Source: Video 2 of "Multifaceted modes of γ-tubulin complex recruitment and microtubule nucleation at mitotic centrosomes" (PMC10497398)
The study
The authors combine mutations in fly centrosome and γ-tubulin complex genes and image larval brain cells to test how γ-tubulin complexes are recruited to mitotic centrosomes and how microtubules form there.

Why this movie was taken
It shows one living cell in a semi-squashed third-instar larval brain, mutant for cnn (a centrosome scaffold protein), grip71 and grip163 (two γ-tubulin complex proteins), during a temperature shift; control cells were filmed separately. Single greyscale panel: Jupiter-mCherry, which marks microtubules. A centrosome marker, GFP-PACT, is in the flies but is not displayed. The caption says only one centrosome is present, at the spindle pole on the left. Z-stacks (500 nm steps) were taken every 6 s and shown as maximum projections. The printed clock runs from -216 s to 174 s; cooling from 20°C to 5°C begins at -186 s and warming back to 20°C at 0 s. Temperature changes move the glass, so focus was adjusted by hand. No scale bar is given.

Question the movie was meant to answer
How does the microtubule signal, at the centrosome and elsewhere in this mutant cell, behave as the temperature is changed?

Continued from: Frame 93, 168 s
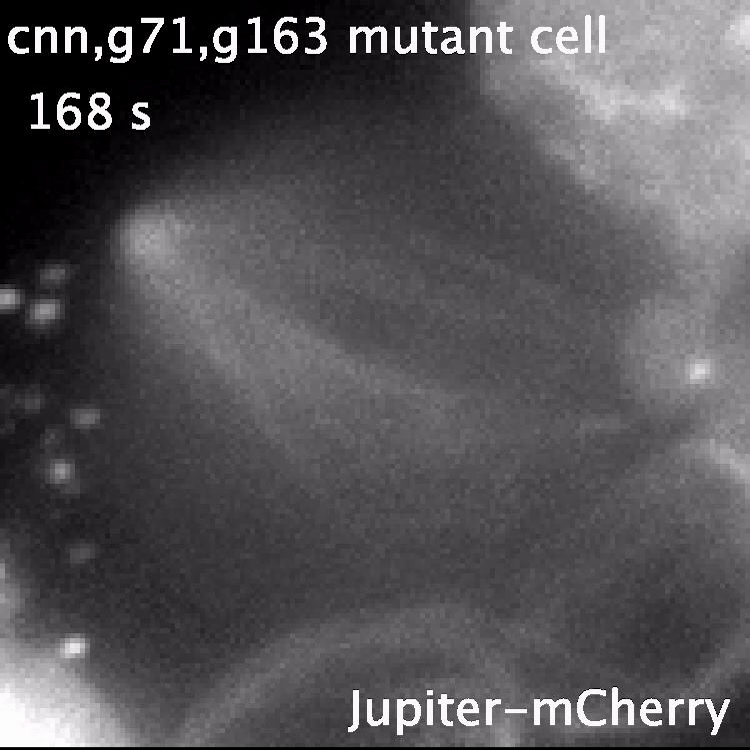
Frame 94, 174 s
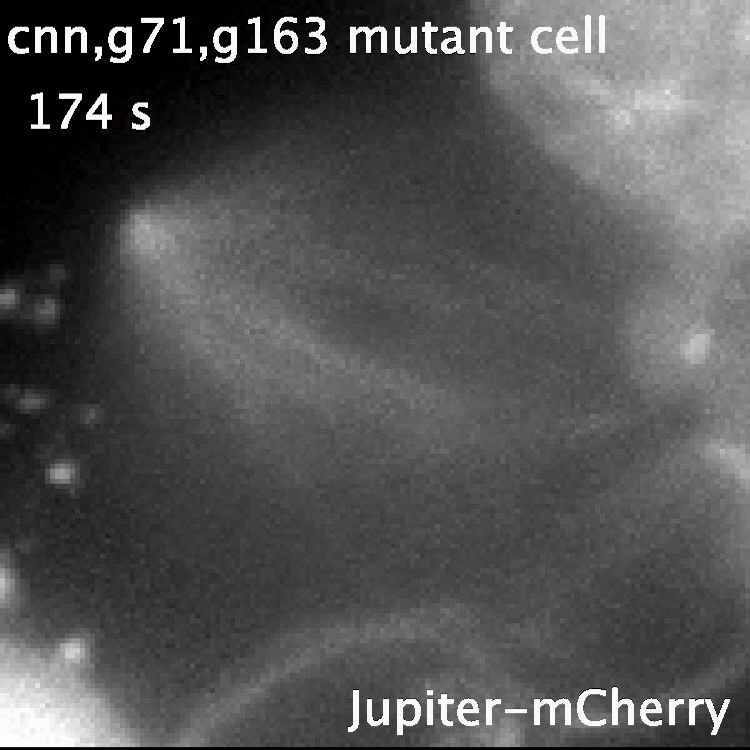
The mutant cell ends the movie with its single-pole spindle still in place, and these last 6 s add no clear new assembly. The centrosomal focus looks tighter and more pointed, and the strands fanning from it are better separated, but the outside puncta blur and dim in the same step, so the focal plane has probably shifted. The far-arm fibre is still faintly visible beyond the bend, again without a second focus.

After almost 3 min of warming the recovery is real but incomplete: the polar focus has only about half its pre-cooling excess over the cytoplasm, and the bundle beside it is also about half as strong. Neighbouring cells are only slightly dimmer than at the start, so bleaching cannot explain the whole shortfall.

Set against the study's control cell, which loses polar microtubules within tens of seconds in the cold and overshoots on warming, this centrosome loses them slowly and regains them weakly. Spd-2 is not mutated here, so it probably maintains a reduced scaffold. In fly embryos, a TACC scaffold forms without Cnn and Msps still accumulates at the centrosome (PMC11804907), so Msps could act here even when few γ-tubulin complexes bind. The movie cannot identify the factor: removing Msps as well would test it, and more cells of both genotypes are needed.

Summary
This mutant larval brain cell builds a lopsided spindle around its only centrosome, despite lacking Cnn, Grip71 and Grip163. At 20°C (-216 to -192 s), microtubules converge on that pole and run through a bent bundle into a far arm with no second focus. Cooling tips the balance toward tubulin loss. The spindle persists at -180 s, thins first at the bend by -126 s, loses most of its polar focus by -72 s and keeps only a faint far-arm trace at -18 to -6 s. Rewarming from 0 s reverses this: the centrosome regains a compact focus by 12 s, a faint fan and a weak strand near the bend are visible by 18 s, and the two join by about 30 s, when a far-edge streak also shows. The bundle strengthens until about 120 s and the spindle body then broadens around a dim central gap until 174 s. The pole stays near half its pre-cooling signal. The centrosome probably concentrates assembly factors, with Spd-2, TACC and Msps as candidates, while surviving stubs, motors, crosslinkers and chromatin-associated assembly probably shape the rest.

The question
The movie answers this clearly for the overall pattern in this one cell, and only partly for mechanism. Jupiter signal at the centrosome falls gradually during cooling (-180, -126, -72 s): the bundle beside it takes about 90 s to halve, and no focus is left by -18 s. The study's control cell loses about half its brighter pole's signal within 20 s, so loss in the mutant looks slow. Elsewhere, the bend clears first, while a far-arm streak lasts until about -36 s and a trace remains at -6 s. On warming, the centrosome responds first and most strongly (12 to 18 s), but stays at about half its earlier signal, whereas control centrosomes exceed theirs by 18 s. The far side regains polymer from about 30 s, partly along the path of the cold-surviving trace. The whole field, including neighbours, is brighter in the cold in both mutant and control films, so raw brightness cannot be compared across temperatures. Focus shifts hide the exact onset. The movie cannot exclude surviving stubs or residual γ-tubulin complexes, and these comparisons rest on single cells.

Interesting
1. The far arm outlasts the polar focus in the cold (-72 to -6 s), and polymer reappears near the bend and far edge by 18 to 36 s. It may contain kinetochore-bound or crosslinked microtubules that survive as seeds, with the gap holding chromosomes. In the study's EB1 film of another mutant cell, a faint streak also remains mid-cell in the cold. Confidence is moderate; label kinetochores and chromosomes, then repeat cooling with kinetochore attachment disrupted.

2. The centrosome extends a fibre along the cell edge from about 30 s, clearest at 138 s and nearly gone by 162 s. No such fibre was evident before cooling, so abundant free tubulin may favour astral growth, although a focus change could have revealed an existing fibre. Confidence is moderate that it is astral, low that it is new; track plus ends with an EB1 reporter at fixed focus.

3. A soft haze remains on the centrosomal side when the polar focus has gone (-18 to -6 s). It could be short microtubules, or protein held by membranes around the spindle. Confidence is low, because it was lost with the focus jump at 0 s; image tubulin with a membrane marker and an inert soluble protein, and photobleach the haze.

